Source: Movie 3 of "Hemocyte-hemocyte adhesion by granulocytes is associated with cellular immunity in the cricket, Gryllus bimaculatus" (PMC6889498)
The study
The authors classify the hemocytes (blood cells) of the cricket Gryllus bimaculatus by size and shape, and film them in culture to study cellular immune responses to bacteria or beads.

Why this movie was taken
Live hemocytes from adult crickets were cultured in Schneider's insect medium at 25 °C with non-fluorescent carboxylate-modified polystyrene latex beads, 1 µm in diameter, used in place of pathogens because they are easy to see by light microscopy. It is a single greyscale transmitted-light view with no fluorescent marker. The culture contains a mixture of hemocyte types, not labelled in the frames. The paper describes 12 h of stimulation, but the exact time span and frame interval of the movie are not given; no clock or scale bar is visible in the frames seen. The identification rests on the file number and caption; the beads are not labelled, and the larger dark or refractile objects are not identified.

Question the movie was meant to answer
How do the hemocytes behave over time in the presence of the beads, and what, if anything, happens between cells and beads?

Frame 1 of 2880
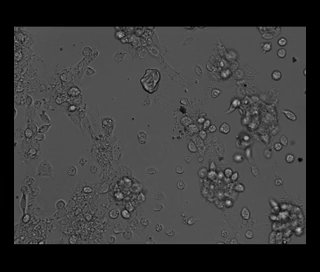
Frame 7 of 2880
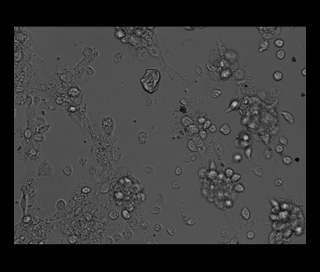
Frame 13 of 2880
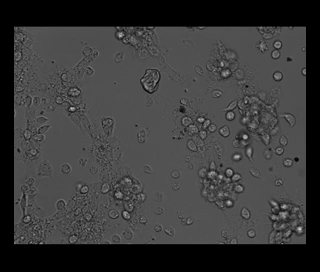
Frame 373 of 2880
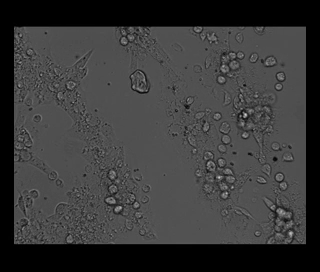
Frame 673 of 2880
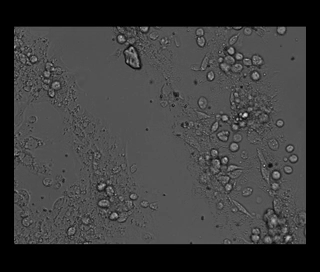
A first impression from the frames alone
The hemocyte population spreads into thin layers, then draws back into thick strands and islands, as in a dewetting transition. Seen: early clumps flatten (about frames 13-907). The faint spread cells between the left band and the lower-left cluster then thin out. The open medium widens, and by about frames 1900-2875 the cells occupy thick, smooth-edged bands and islands full of rounded bodies. Earlier notes counted about 170 compact bodies to frame 900 and about 270 late. Established: cohesive cell layers can retract from a substrate when cell-cell cohesion and contractility overcome adhesion. Inference: the culture may switch from an adhesion-dominated to a cohesion-dominated state, and the many link failures would be local ruptures of that process rather than independent events. Arrival of cells from outside the field, cell division, declining health or secreted glue could also contribute, and no bead-free control is available here.

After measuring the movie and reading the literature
Cricket blood-cell layer gives way to rounded masses
In one film of cricket blood cells with plastic beads, a thin spread layer gives way to masses of rounded cells while the ground covered changes little, and the film cannot show that the layer pulls back like a drying film.

Tests first. A whole-layer retraction needs falling covered area, inward flow and evidence on adhesion or contractility. Area gave a mixed result, flow was inconclusive, and the third cannot be tested in this movie.

Insect blood cells flatten on a surface, send out sticky processes and gather into clumps. In this film, one movie with beads, a thin carpet gives way to masses of rounded cells. From frame 1506 to 2766 thin ground falls from 0.43 to 0.23 of the field, dense ground rises from 0.20 to 0.36 and bright round bodies rise from 60 to 111. The rise holds at 3 of 3 thresholds, and steady bead images make late focus drift unlikely. The outline smooths, mostly before this change.

Covered ground ends at 0.59 after a peak of 0.63. It falls late at 2 of 4 mask thresholds and rises at 2 of 4. The falling pair detects faint cells better, so a small real loss is possible and counts for the dewetting idea. Left-side baring and a broken link are real. Flow was convergent in 4 of 4 estimates, but all four intervals include zero and are wide.

Where do the round bodies appear? Of 199 new tracks, 40 began near the border, as chance predicts. Of 159 interior ones, 153 began on ground already covered, but 124 of those were already dense and only 29 thin. This favours build-up on existing masses over sideways arrival. It does not show spread cells rounding directly, and 160 tracks also ended, so detection turnover is large. Settling from above remains open.

The first reader said no bead-free control existed. Movie C is hemocytes alone, and its dense area rises from 0.006 to 0.061 with bodies from 2 to 16. In that one movie, rounding occurred without beads; density differs. The E. coli movie loses covered area, 0.61 to 0.39, but dense area and bodies do not rise over the whole movie and masses leave the view.

Poor health may contribute. The paper reports 71.29% of granulocytes PI-positive 12 h after bacterial injection and inert bead-fed cells at 48 h. The filmed cells keep moving, and no viability dye was used.

The source paper is the nearest known result: it reports net-driven clustering, and its Fig. 3 uses this movie only for bead capture. Hemocyte clumping in culture is known. What remains new is a measured time course in one movie. Ordinary aggregation is my preferred reading, at about 50%; dewetting is unsupported but not refuted. Side views, cell labels and a viability dye would decide.

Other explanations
1. Global dewetting / adhesion-to-cohesion switch (about 20%). FOR: covered area falls late at the 2 sensitive thresholds; 4 of 4 flow values convergent; smoother outline; edge-to-dense distance 12.2 to 5.0 px (partly a by-product of more dense area); a link breaks near frames 2041-2101; left-side baring. Movie 1 resembles it more, area 0.61 to 0.39 and a two-lobed mass with a neck, but masses leave the view. AGAINST: the fall is small and threshold-dependent; no significant convergence; much smoothing precedes the rounding. Needed tests of adhesion, cohesion and myosin cannot be run here, so it is unsupported but not refuted.
2. Declining health with loss of spreading (about 15% as sole cause; likely contributor). FOR: after E. coli injection 71.29%, 45.97% and 76.24% of granulocytes were PI-positive at 12, 24 and 48 h; bead-fed granulocytes inert and net-free at 48 h; Movie C becomes nearly still, lag correlation 0.63 to 0.87. AGAINST: lag correlation in the main movie only 0.45 to 0.54-0.63, so motion continues. No viability dye in the film.
3. Arrival from outside or above (about 10% as sole cause; contributor). FOR: 40 tracks began at the border, 6 on bare ground; inward displacement 6.9 px at the top late. AGAINST: border share no more than chance. Settling onto existing masses cannot be tested in one plane, so it could be larger.
4. Focus or display artefact (below 5% after frame ~700).
5. Division: not tested.

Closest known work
Nearest: PMC6889498 (source, opened): same cultures; clusters gathered by nets; late net loss. Left as new: only the time course in Movie 3 of thin, dense and covered area.
PMC9657452 (opened, passages): Galleria hemocytes clump in culture. Differs: no spread-then-rounded time course.
PMC10321396 (opened, passages): granulocyte aggregation and hemocytin network in nodules. Differs: about 1 min, microbes, moths.
PMC5691206 (opened, passages): cell aggregates spreading on microparticles, treated as wetting. Differs: opposite direction, not hemocytes.
PMC5340403 (abstract seen; opening returned only references): adhesion-cohesion balance in liver organoids. Differs: cell type.
PMC4015701 (abstract only, not opened): hemocytin fibre network in silkworm.
No hemocyte dewetting paper found in 6 searches, which cover titles and abstracts only.

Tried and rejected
My first draft said the flow showed no convergence in the right sheet; bootstrap intervals are wider than the simple errors of a check, and I now call the flow inconclusive on both sides. It also said 'most late dense pixels came from thin pixels'; the true right-side share is 47% of all late dense ground and 83% of the newly dense. Early flow (31-931) was strongly convergent (-0.34 left, -0.19 right) but had 64% valid windows and single moving cells. The first flow script failed. Component counts and perimeter ratios in Movies 1 and C were too noisy. Movie C body tracks: 27 births, 26 interior, 16 on dense, 5 thin, 5 bare ground, where dense averaged 3% of the field.

